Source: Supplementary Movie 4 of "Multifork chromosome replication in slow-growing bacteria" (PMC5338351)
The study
The authors follow chromosome replication in single living cells of Mycobacterium smegmatis, a rod-shaped bacterium that grows from its poles and often divides asymmetrically. They tag replisome subunits and the origin-binding protein ParB with fluorescent proteins and film cells by time-lapse fluorescence microscopy in a microfluidic chamber.

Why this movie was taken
To follow replisomes and chromosomal origins (oriC) together. Two double-labelled strains were used, and the caption does not say which is shown. Most likely it is DnaN-mCherry (red, sliding clamp; foci mark assembled replisomes) with ParB-mNeon (green; foci mark oriC), because red is diffuse while green is a focus in the first frame. The alternative is alpha-EYFP (green, replisome) with ParB-mCherry (red, oriC). Blue is probably the transmitted-light image. Single panel; printed clock 0 to 560 min, 57 frames, so about 10 min apart. Scale bar labelled '5 unit', probably 5 µm. Temperature and medium are not given for this movie.

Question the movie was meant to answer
In individual cells and their descendants, when and where do replisome and origin foci appear, how do their number and position change, and how does this relate to cell division?

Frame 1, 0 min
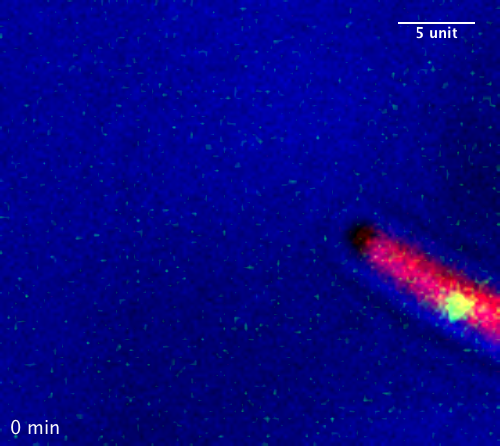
Mycobacterium smegmatis carries one circular chromosome, copied by two replication forks that start at oriC and meet at the terminus. ParB binds parS sites near oriC, so a ParB focus marks an origin, or several lying too close to resolve. DnaN, the sliding clamp, is loaded onto DNA at active forks, so it gathers into foci while replisomes work and otherwise spreads through the cell. In other work on mycobacteria, duplicated origins separate soon after initiation, ParA helps move them apart, and polar growth with off-centre division yields unequal sisters. The movie will test when replisomes assemble, where they sit relative to origins, and how a round of replication is timed against division.

Assuming the DnaN/ParB strain, this cell appears to be between rounds of replication: the clamp is diffuse along the rod with no distinct focus, while ParB forms one strong focus well away from the visible pole. The simplest reading is a cell with an unreplicated chromosome awaiting initiation. However, the other pole lies outside the field, so a second origin or a replisome there would be missed, and a weak clamp focus could be hidden. The rod also looks too wide for the scale bar to be 5 µm, so I will judge positions relative to the cell.

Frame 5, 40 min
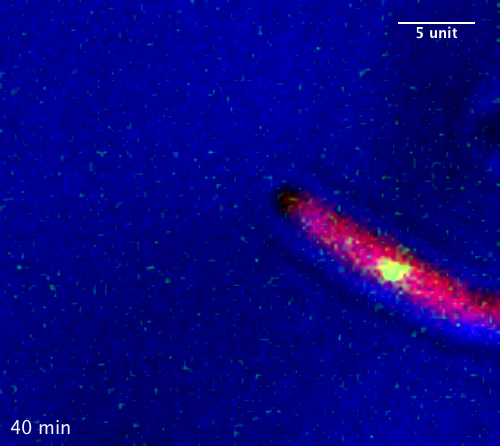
The cell still appears to be between rounds of replication after 40 min. DnaN stays spread along the visible rod with no lasting focus, so there is no sign of an assembled replisome, although a weak one under the ParB signal could be missed. The origin region remains a single ParB cluster: it stretches along the cell at 10 min, looks weak or loose at 20 and 30 min, and is compact again at 40 min. Because it never resolves into two lasting foci, this is probably origin motion or focus drift, not segregation.

The visible pole advances, fastest in the first 10 min, but ParB moves with it and their separation changes little beyond frame-to-frame scatter. The rod is therefore mostly shifting as a whole, perhaps pushed by growth at its hidden end or simply drifting in the chamber. Elongation at the visible pole must be modest, unless the origin follows it.

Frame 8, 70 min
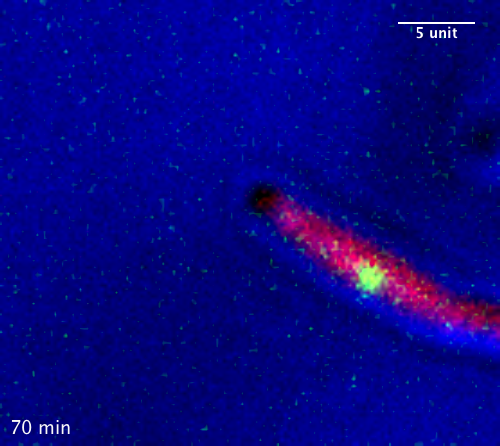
The cell still shows no sign of starting replication after 70 min: DnaN remains dispersed through the cytoplasm, with no focus that persists, and ParB still marks a single origin cluster. The clamp is therefore present but not visibly concentrated at forks, as expected if the cell is still waiting for initiation. A faint replisome, or newly copied origins too close to resolve, cannot be excluded.

The origin region is mobile within the cell. ParB moves toward the visible pole through 60 min, faster than the pole itself advances, then falls back by 70 min to about its 40-min distance from that pole. The cluster is briefly stretched at 60 min but compact again at 70 min, so this looks like chromosome wandering, perhaps with some focus drift, rather than ParA-driven separation of sister origins.

The rod is now elongating: the stretch from the visible pole to the bend beyond the origin lengthens by about 8% from 40 to 70 min, roughly two thirds of the pole's advance, and the rest is movement of the whole rod. ParB keeps nearly the same distance from the pole, so either the origin follows a growing pole or the new length lies beyond it.

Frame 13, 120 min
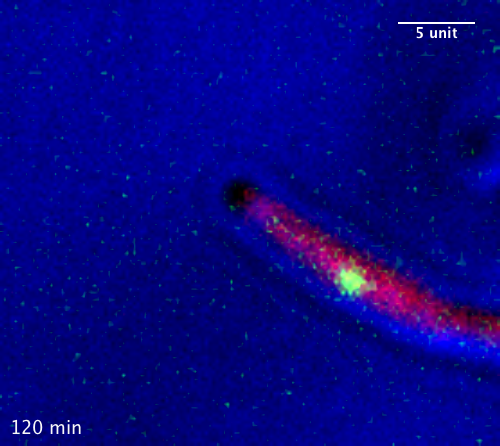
The cell still shows no sign of an assembled replisome at 120 min. DnaN stays dispersed along the rod, and its slight unevenness beyond the origin at 90 and 100 min does not persist as a focus.

The origin region is more restless than before. ParB shifts toward the visible pole and stretches along the cell from 80 to 100 min, then gathers into one compact focus at 110 and 120 min, slightly farther from that pole than at 70 min. Such stretching could mean freshly copied sister origins that briefly part, but its reversal, with no clamp focus, fits better with a flexible or fast-moving origin region, or with focus drift. Initiation with unresolved sisters remains possible.

The rod keeps elongating before any replisome appears: the stretch from the visible pole to the bend beyond the origin gains another 8% or so between 70 and 120 min. ParB gains only slightly on the pole and so stays a little past the middle of this stretch. No septum is visible near the origin.

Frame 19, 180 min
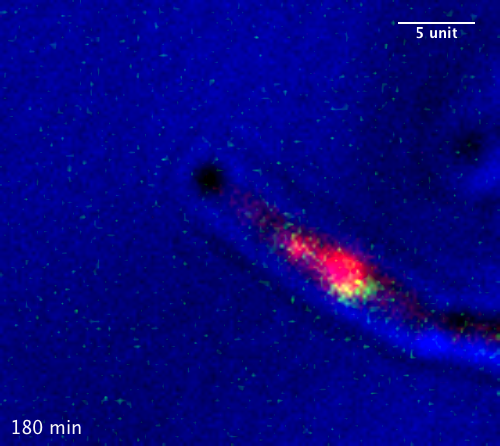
The cell has now started replicating its chromosome. DnaN begins to concentrate beside the origin at 130 min and by 140 min forms a bright focus overlapping ParB, as expected when clamps are loaded at new forks. The cytoplasmic signal dims as clamps gather, although per-frame contrast scaling could exaggerate this.

The origin is copied and separated quickly. ParB splits into two foci by 150 min, and by 160 min they flank the replisome along the cell axis, moving outward while the forks stay between them; ParA probably drives this. The sister nearer the visible pole is fainter at 170 min and unclear at 180 min, probably out of focus rather than lost. DnaN looks bilobed at 180 min, perhaps two forks parting, but one frame cannot settle it.

This sequence supports the DnaN/ParB strain, and suggests the earlier ParB stretching was origin motion. The visible pole also gains distance from the replisome after 140 min, so growth there is now more plausible.

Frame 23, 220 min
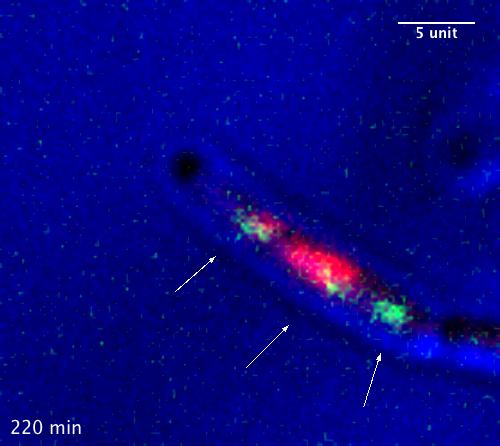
The cell now appears to carry at least three separate origin regions, so one copied origin has probably fired again before the first round finished, giving overlapping replication. In other work 10-15% of M. smegmatis cells start a new round this early (PMC6761567). The authors' arrows mark three ParB foci from 190 min: one on the visible-pole side, one against the main DnaN cluster and one beyond it. The last two come from the region where ParB was a single broad patch at 180 min, so that sister was probably recopied; a loosely packed ParB cluster remains possible. The pole-side sister's return supports its having been out of focus.

The outer origins are pulled apart unevenly: the pole-side one jumps outward by 210 min and its counterpart by 220 min, increasing their spacing by about half while the main replisomes hold their place.

A smaller DnaN focus now sits beside the pole-side origin, separated from the main cluster. It may be a fork from the first round or a new replisome at that origin. No septum is evident among the three origins. Beyond the distal one, however, the outline is pinched at the bend and dispersed DnaN almost disappears there, marking a junction with a neighbour, probably a sister from an earlier division.

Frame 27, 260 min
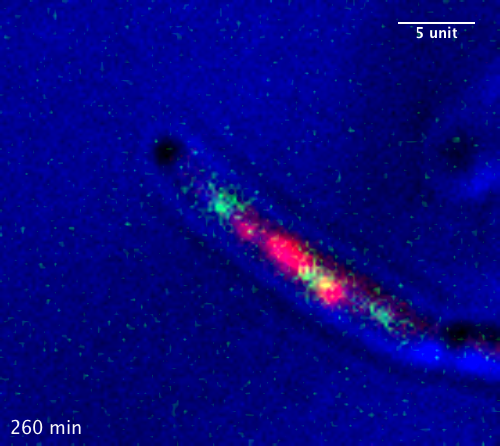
The cell probably has more than one set of replisomes working, which strengthens the case for overlapping rounds. DnaN around the central cluster lengthens at 230 and 240 min, and by 250 min part of it has separated as a distinct focus on the middle ParB origin. The simplest reading is new forks at a recopied origin while older forks continue in the central cluster, though first-round forks moving apart could look similar. Middle ParB is stretched at 260 min, but two origins are not resolved.

Outer origins show no such persistent overlap. The pole-side one moves ahead of its small DnaN focus, which merges with the main signal at 240 min and reappears behind it by 260 min; this weakens the idea of a new replisome at that origin. The distal origin has no obvious DnaN focus.

The visible pole now advances while the distal origin stays put, supporting real elongation. The pole-side origin outpaces the pole, so active segregation probably contributes too. No septum is evident among these origins.

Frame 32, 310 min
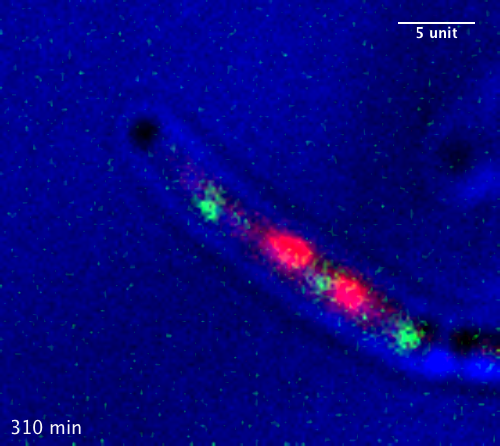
The cell now appears to run two separate centres of replication. Part of DnaN had already split off onto the middle ParB; it now grows into a cluster matching the original and moves off that origin to lie between it and the distal one. Origins moving out to flank their replisome is what the first round showed, so this supports middle and distal ParB being sisters from a recopied origin. The other cluster could hold older forks. Alternatively, both chromosomes have been recopied, with middle ParB containing two unresolved origins.

The small DnaN focus stays beside the pole-side origin through 280 min, then rejoins the central cluster and is no longer distinct at 310 min, weakening the case for a replisome at that origin.

The distal origin sharpens and moves outward, while the visible pole now outruns the pole-side origin, strong evidence of growth at that end. No new septum is evident between the origins.

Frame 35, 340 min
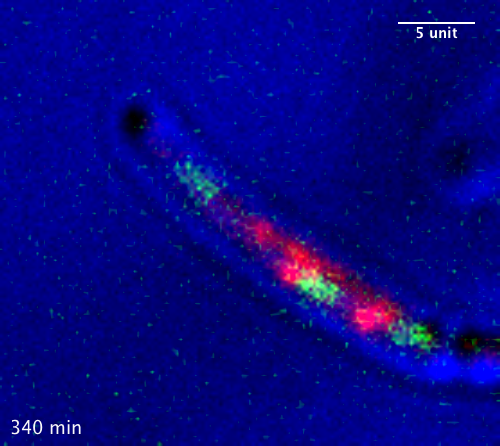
The cell keeps replicating at two centres, which are now moving further apart. The distal DnaN cluster moves off the middle origin toward the distal one, while the main cluster stays beside the middle origin, widening the gap between clusters by about a quarter. The forks thus appear to be drawn into separate halves, probably as the chromosomes they copy segregate.

Middle ParB brightens at 320 min and stays broad, first across the cell, then along it. With DnaN on both sides, it could hold two unresolved origins, one from each recopied chromosome. Outer ParB foci also stretch, so shape alone cannot settle this.

The small DnaN focus re-emerges poleward of the main cluster by 320 min, without joining an origin, fitting forks that part and regroup. Both clusters look looser at 340 min; one frame cannot distinguish clamp release from focus drift.

The visible pole advances, and the pole-side origin moves closer to it. No septum is evident.

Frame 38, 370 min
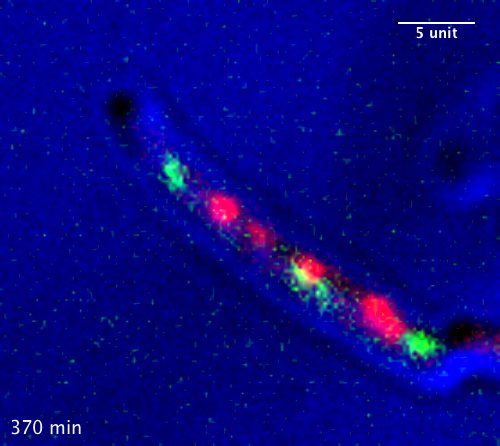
The cell now probably replicates both of its chromosomes, with forks sorted into each half. By 370 min a bright DnaN focus appears just behind the pole-side origin, poleward of the persistent small focus, while DnaN at the middle origin shrinks. Forks moving out of the central cluster would explain both changes, though newly loaded clamps could too. With DnaN now between each outer origin and the middle ParB, the reading that both chromosomes were recopied gains weight over recopying of the distal sister alone. Middle ParB would then hold two origins, but it only stretches and does not resolve. Its remaining DnaN could be older forks.

The foci tighten again, so the looseness at 340 min was probably focus drift, not clamp release.

The pole-side origin keeps pace with the advancing pole. Beyond the distal origin the cell appears to break from its neighbour: the outlines kink abruptly at the pinched junction between 350 and 360 min. In other work M. smegmatis daughters snap apart within about 10 ms after septation (PMC4999543), so this is probably the last step of an earlier division, the snap itself falling between frames. No septum is evident between the origins.

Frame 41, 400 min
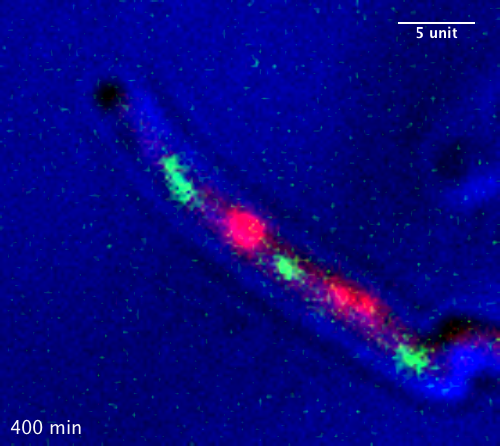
The cell now organises replication into two centres, one in each half. By 380 min the pole-side DnaN focus has moved back from its origin and apparently merged with the small focus, so these are probably forks that part and regroup. DnaN on the middle origin also vanishes by 380 min and does not return: those forks may have joined a neighbouring cluster, or older forks may have finished and released their clamps. The repeating order of origin, replisome, origin, replisome, origin strengthens the reading that both chromosomes were recopied, though middle ParB gathers into one compact focus and still does not resolve into two.

The distal replisomes also shift away from their outer origin, toward the middle of their half. DnaN there looks dimmer and bilobed at 400 min, perhaps from forks parting or from early clamp loss; one frame cannot say.

The visible pole advances while the pole-side origin stays behind, widening their gap by about a third, consistent with growth at that end. That origin stretches without lasting separation. No septum is evident between the origins.

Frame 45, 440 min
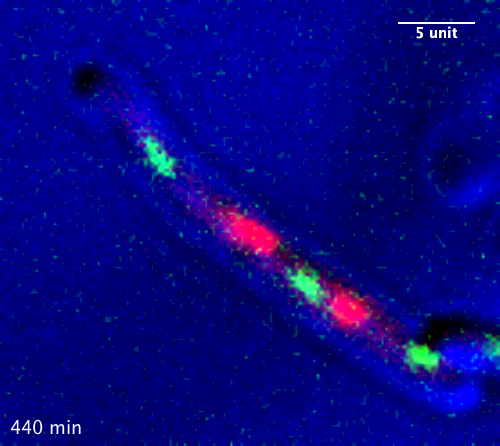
The cell keeps two replication centres working while the growing end carries its origin away from them. Distal DnaN is compact again by 410 min and stays bright, so its dim, bilobed look at 400 min was not the start of lasting clamp release. The two DnaN clusters keep nearly the same spacing, although the pole-side one lengthens at 440 min, perhaps as forks part.

The visible pole advances throughout, while its origin moves in jumps: outward by 410 min, back by 420 and 430 min, then outward again at 440 min, leaving its gap from the replisome larger by almost half. The distance from the pole to the distal origin also grows, so this is real elongation, with segregation probably adding to it.

Middle ParB sits nearer the distal replisome at 420 and 440 min but is loose and midway at 430 min. It is therefore restless and still does not resolve into two.

Beyond the distal origin, two separate rounded ends now lie side by side, so the cell has parted from its neighbour and shows its own far pole. The new ParB signal past it belongs to the neighbour. No septum is evident between the three origins.

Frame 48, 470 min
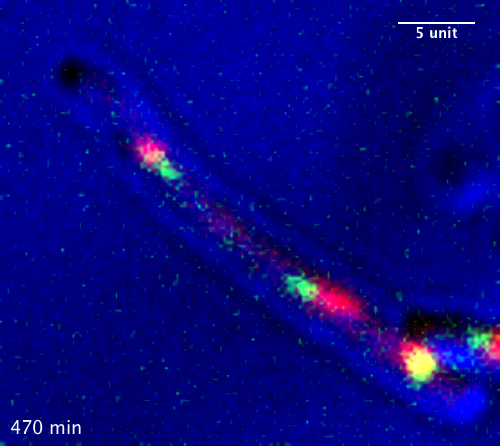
The cell appears to finish copying in its pole-side half and fire its outer origins again. The pole-side DnaN cluster is bright at 450 min, breaks into weak, spread signal by 460 min and leaves only haze at 470 min, as expected if those forks terminated and released their clamps. DnaN then appears directly on the distal ParB origin by 460 min, intensifying by 470 min, and at the pole-side origin by 470 min. Such overlap marked the first initiation, so newly loaded clamps are likelier than old forks moving over, though forks have relocated before.

Middle ParB overlaps DnaN at 460 min, but by 470 min DnaN lies mainly beside it as an elongated cluster. These may be persisting distal forks, which would make rounds overlap there, or new forks at the middle origin.

The visible pole advances away from its nearly stationary origin, so growth continues. No septum is evident between the origins: this cell seems to re-initiate before visible division.

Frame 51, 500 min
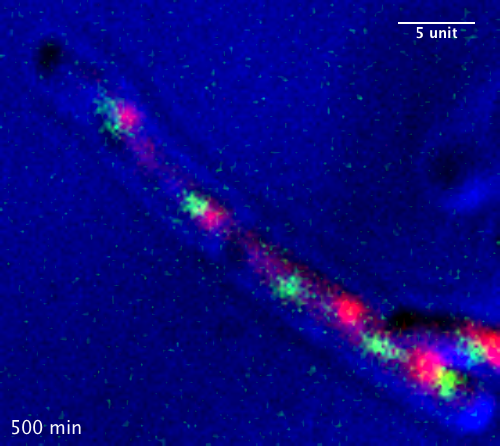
The cell has now copied both outer origins again, confirming the initiation suspected at 470 min. By 480 min ParB on each side forms two foci, giving five origin regions with the unsplit middle one. The pole-side sisters separate mostly by 490 min, one advancing faster than the pole itself, while the distal pair parts mainly between 490 and 500 min as its inner sister moves inward. This fits rapid active segregation, probably ParA-driven. A large DnaN cluster stays between the distal sisters, matching the first round; on the pole side, DnaN trails just behind the outer sister.

A further DnaN focus condenses where only haze remained at 470 min and persists beside the inner pole-side sister. My termination reading there is therefore less secure: older forks may have survived, although new loading is possible. DnaN beside middle ParB draws away and becomes compact without that origin splitting, favouring older forks and overlapping rounds.

The visible pole keeps growing. A faint dark break between the inner pole-side sister and middle origin at 500 min could be an early division site, but needs confirmation.

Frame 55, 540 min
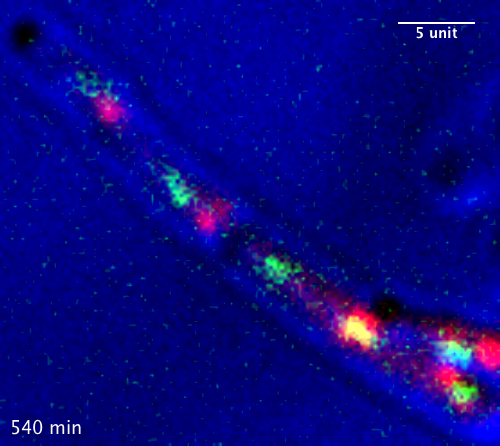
The cell now appears to be dividing between its two replication centres, with replication still under way. The dark break suspected at 500 min stays in place and sharpens, and dispersed DnaN is interrupted there by 520 min, as expected at a closing septum. Cytoplasmic separation is not proven. The break lies close to mid-cell, roughly 45% of the way from the visible pole to the far pole while both are still in view, so division is only mildly asymmetric. It would leave two origin regions on the visible-pole side and three on the other, each side inheriting active forks, so replication need not finish before division starts.

Middle ParB moves closer to this site, still as one cluster. Across the break, the inner pole-side origin draws away from its DnaN, which remains beside the site and looks bilobed at 540 min; these may be older forks near the terminus. The outer origin keeps pace with the growing pole and leaves its replisome behind.

The inner distal sister jumps inward onto the neighbouring DnaN cluster between 530 and 540 min. Having been copied so recently, it has more likely moved onto existing forks than fired again. DnaN between the distal sisters shrinks at 540 min, but one frame cannot show termination.

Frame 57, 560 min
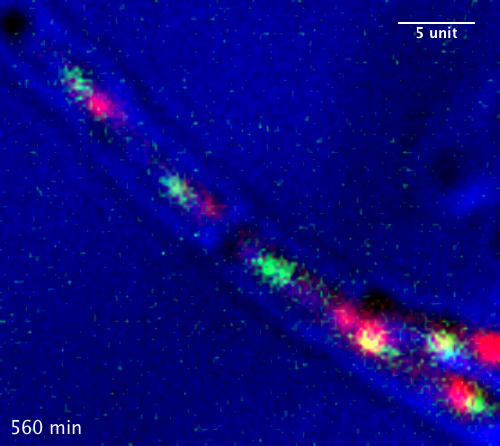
The cell ends the movie still replicating on both sides of the probable septum. The dark break holds its place and dispersed DnaN remains interrupted there, but the halves do not visibly part, so cytoplasmic separation stays unproven.

Beside the break, the bilobed DnaN draws into one focus at 550 min, then is small and dim at 560 min. Older forks nearing the terminus and shedding clamps would explain this, though one frame cannot exclude focus drift.

On the other side, DnaN between the distal sisters is bright again by 550 min, so its shrinkage at 540 min was not termination. The inner distal sister slips back outward, leaving a second DnaN lobe toward the still-unsplit middle origin by 560 min. This favours transient contact with existing forks over a new initiation.

The visible pole advances away from the stationary break, carrying its origin and replisome along. Growth and replication therefore continue during apparent division, with each prospective daughter inheriting chromosomes already being copied.

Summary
Mycobacterium smegmatis loads DnaN clamps when replication starts at oriC, while ParB follows origins as they segregate. Until about 120 min the visible cell elongated slowly with dispersed DnaN and one mobile ParB cluster. DnaN gathered at that origin at 130-140 min. Sister origins appeared by 150 min and flanked the replisome by 160 min, probably moved by ParA.

Three ParB foci appeared from 190 min and two replication centres by about 310 min, so rounds probably overlapped. The cell broke away from a neighbour, probably its sister, between 350 and 360 min, and its own far pole was visible by 420-440 min. The pole-side DnaN largely dispersed at 460-470 min, as if finishing, but a later focus nearby leaves this uncertain. DnaN then formed at both outer origins, which split by 480 min, giving five origin regions. A dark break appeared between the two replication centres at 500 min, and dispersed DnaN was interrupted there by 520 min. It left two origin regions on the visible-pole side and three on the other, with DnaN foci on both sides. The visible pole kept growing, but daughter separation at this new site was not seen.

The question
The movie answers partly. It shows clearly that replisomes assemble at an origin away from the visible pole (130-140 min), that sister origins move outward around the replisome (150-160 min), and that outer origins fire again (460-500 min) at about the time the break appears. Replication therefore continues during apparent division (520-560 min). The break lies near mid-cell, roughly 45% of the length from the visible pole, so division looks only mildly asymmetric. Re-initiation before division also occurs in other M. smegmatis studies (PMC6007833, PMC5871693).

This cell runs slowly. DnaN foci last about 320 min before the pole-side cluster disperses, against about 120 min per round for the same reporter pair elsewhere (PMC6761567), and the cell takes about 330 min to double in length. Slow forks, overlapping rounds or both could explain this.

Fork and chromosome numbers remain uncertain, because foci merge and middle ParB never resolves. The break leaves middle ParB wholly on the distal side, which weakens my idea that it held one origin from each chromosome. One lineage, ending before separation, cannot show the descendants' cycles.

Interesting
First, the outer origins fire within about 10 min of each other, while the middle one stays unsplit from 190 to 560 min. Before they fire, the middle focus carries about as much ParB signal as each outer one, so it shows no sign of hiding extra copies, although clipped display values could mask a difference. Origins in one cytoplasm may differ in readiness. Confidence is moderate; calibrated ParB counting and super-resolution imaging could decide.

Second, DnaN foci part and regroup, notably at 240-260 and 320-380 min, as reported in other M. smegmatis cells (PMC6761567). Sister forks may be loosely held together rather than fixed in one factory. Confidence is moderate, because focus drift contributes. Labelled loci on each chromosome arm, filmed every minute with DnaN, would show which forks meet.

Third, DnaN beside the probable septum becomes bilobed at 540 min, joins at 550 min and dims at 560 min. Older forks may finish at a terminus held near the division site; in other work the terminus waits there and the septum forms between its two copies (PMC5871693). Confidence is low, since the movie ends there. Labelling the terminus together with FtsZ and DnaN, and blocking division, would test it.

